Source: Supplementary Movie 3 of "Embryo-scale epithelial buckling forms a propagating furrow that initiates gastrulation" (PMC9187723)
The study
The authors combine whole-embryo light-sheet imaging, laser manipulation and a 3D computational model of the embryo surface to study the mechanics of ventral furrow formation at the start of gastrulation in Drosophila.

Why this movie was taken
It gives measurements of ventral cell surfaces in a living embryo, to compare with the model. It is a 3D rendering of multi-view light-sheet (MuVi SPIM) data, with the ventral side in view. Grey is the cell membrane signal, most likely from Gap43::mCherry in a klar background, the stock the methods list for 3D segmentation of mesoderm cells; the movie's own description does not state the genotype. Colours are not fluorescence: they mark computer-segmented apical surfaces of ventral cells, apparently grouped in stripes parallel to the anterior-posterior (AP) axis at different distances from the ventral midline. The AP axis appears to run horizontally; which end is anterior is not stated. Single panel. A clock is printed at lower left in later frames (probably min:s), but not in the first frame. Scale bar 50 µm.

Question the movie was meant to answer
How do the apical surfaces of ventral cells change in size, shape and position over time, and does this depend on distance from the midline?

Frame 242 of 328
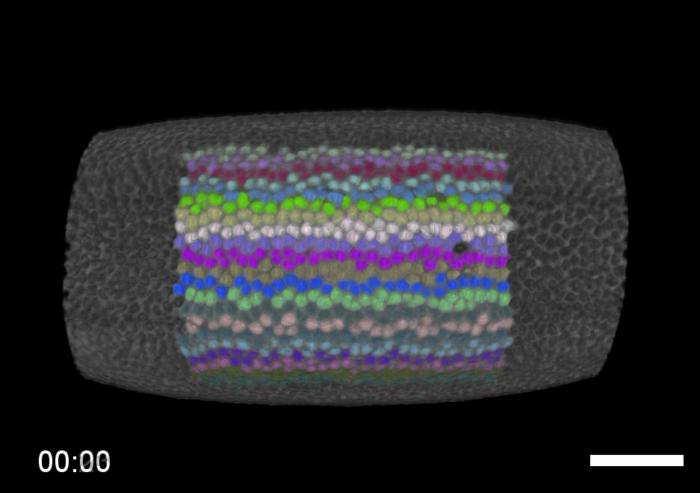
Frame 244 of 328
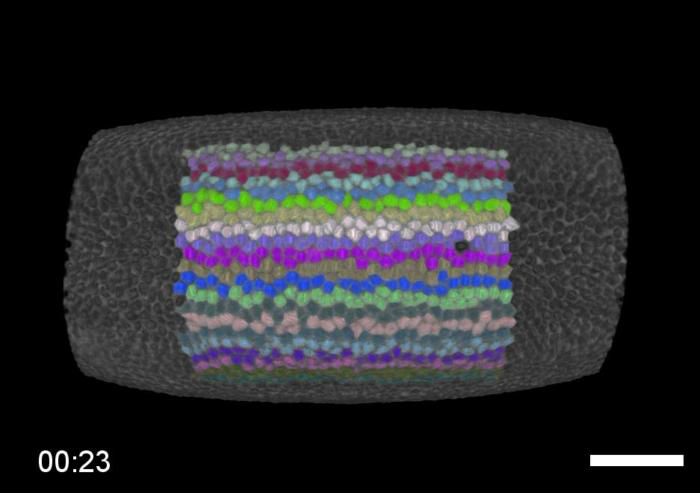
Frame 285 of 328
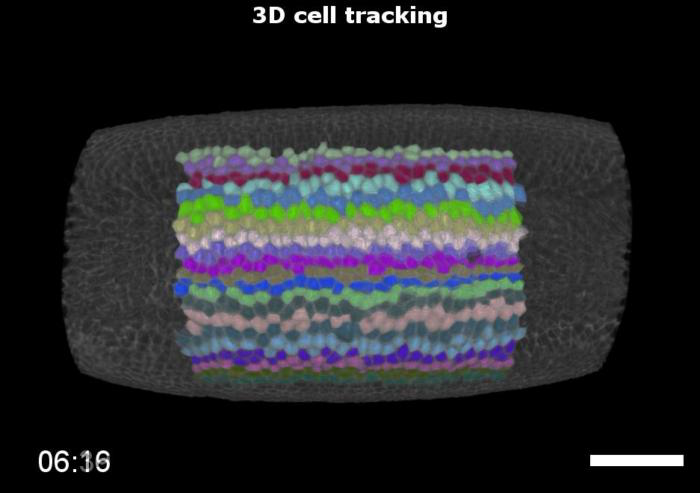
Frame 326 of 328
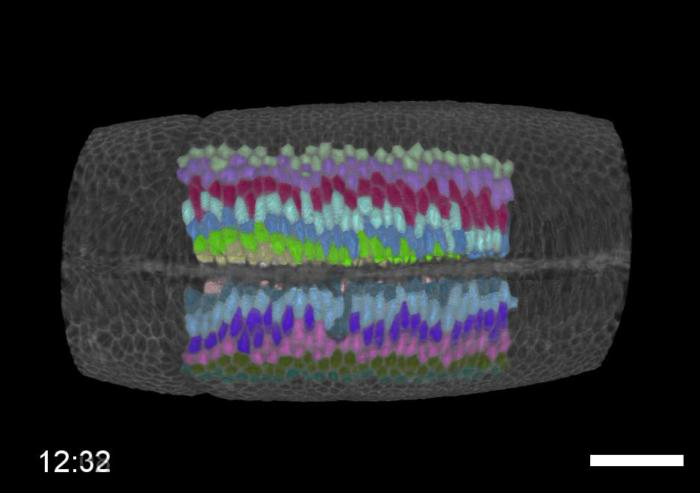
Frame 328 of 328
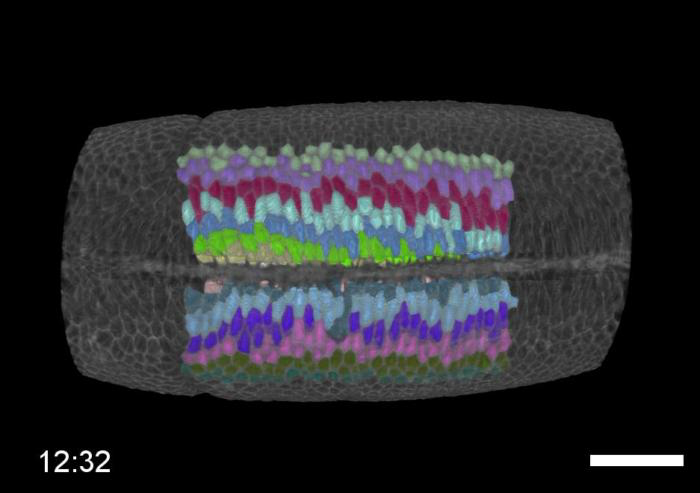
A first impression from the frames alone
The furrow takes in more cell rows, and earlier, at the end away from the notches. Seen: by about 07:03 a central strip is already thinner in the half away from the notches. From 08:37 to 09:47 central labels vanish there first. At 12:32 about seven strips are missing near the notches and about ten at the other end, with extra loss on both flanks. The prospective mesoderm is often treated as a uniform band. Inference: intake may vary along AP, through a difference in timing, mesoderm width or contractility, or through anterior tissue being held back by the nearby cephalic furrow. Strips drawn slightly oblique to the true midline would give a surplus on one flank and a deficit on the other, not losses on both.

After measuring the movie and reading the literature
Fly ventral furrow closes later near head fold
In the one fly embryo tracked here, cell rows sink into the belly furrow about one to two and a half minutes later beside the presumed head fold than further back, so fewer rows are inside when the movie stops; the paper's own plots already show a head-to-tail difference in furrow timing.

During gastrulation the fly's ventral cells constrict, fold inward and leave the surface. In this movie they are painted in strips parallel to the head-tail axis, so a strip that disappears marks tissue taken into the furrow. The first reader saw more strips vanish, and earlier, away from a pair of notches, taken here by position as the cephalic furrow. Everything below about rows comes from one embryo, and the tests that would settle the cause (following rows to closure, fate markers, mutants) cannot be run on these files.

The observation holds. By eye about seven strips are gone beside the notches and about ten at the other end at 12:32. Automated upper-flank losses rise from 3 to 5 strips. All 5 strips that reach half area at both ends do so later near the notches, by 0.7 to 2.4 minutes; the trend is significant in 3 of 5, none of them on the lower flank. The strips are not badly tilted: the centre of the lost interval moves by half a strip while its width changes by three.

Why? At 7 minutes about as many strips are shrinking at each end (7 and 6), but they have shrunk more at the far end. That suggests a fold further along, not a wider band. Anterior strips were still going under when the movie stopped. Against this, the count difference did not close within the movie, the lag grows instead of staying fixed, and the paper's pooled area curves show little anterior-posterior difference.

The source paper plots the timing difference. Its text describes a furrow starting in the middle and spreading to both poles, but Fig. 4b,c and Supplementary Fig. 3d separate anterior from posterior. In the pooled traces furrowing 100 um anterior of centre lags that 100 um posterior, although the six embryos vary and not all are skewed. Movies 4 and 5, apparently one embryo, show it by eye. Fig. 3f shows the same embryo and strips as this movie. What I did not find there is a row count or a comment on the asymmetry.

Restraint by the cephalic furrow is untested. The gradient runs across the whole window, and published embryos lacking both this fold and midgut movement internalise mesoderm later, not earlier. A lasting difference in how many rows enter is not excluded; I give it about 10%.

Verdict: a real pattern in one embryo, most likely an unremarked part of a published timing difference.

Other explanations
1) More rows fated to enter away from the notches (wider mesoderm): about 12%. For: 10 vs 7 strips at the end, not equalised. Against: shrinking band no wider there (6 vs 7 strips at 7.0 min; 5 vs 6 at 5.9), though this depends on a 0.95 cutoff with strips 8 and 14 close to it, and shrinking is only a proxy for fate. Untested: Snail/Twist.
2) Cephalic furrow holding anterior tissue back: about 15%, as a contributing cause of the lag, not an exclusive alternative. For: lag greatest beside the notches. Against: gradient spans the window. Embryos from bicoid nanos torso-like mothers, lacking this fold and midgut movement, internalise later (PMC4846315), but that mutant does not isolate the fold. Untested here.
3) Strips oblique to the midline: below 10% as main cause (midpoint shift about 0.5 strip vs width change 3), but with roll it may explain why the upper flank carries most of the effect (top of strip 5 moves y 48 to 80 at left, 54 to 115 at right).
4) Rendering or labelling artefact: about 5%; the loss is visible cell by cell by eye.
5) Action of the posterior midgut: untested.

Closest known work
Nearest: PMC9187723 (source, opened): same experiment, plots AP-dependent furrow timing with anterior and posterior separated. Left as new: only the count of surface rows by AP position in one embryo.
PMC4846315, Rauzi 2015 (passages read): about 10-cell constricting band; delayed internalisation in mutants without cephalic furrow and midgut movement; analysis pooled over a central 180 um; no AP row count in the passages seen.
PMC11081494 (passages read): mesoderm invagination staging and ectoderm strain by AP position; no row count in the passages seen.
PMC12527948 (one passage read): cephalic furrow; nothing on mesoderm intake in it.
PMC9081377 (abstract opening only, not opened).

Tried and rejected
A first labelling script produced nothing and was rewritten. Strip tilt rejected as main cause. A wider shrinking band was looked for at 5.9, 6.6 and 7.0 min and not found. A fixed time shift fits poorly. Automated lower-flank and total counts not trusted because of grey/teal confusion. Lower-flank slopes not significant. Five literature searches found no row-by-AP count, limited to open-access titles and abstracts.

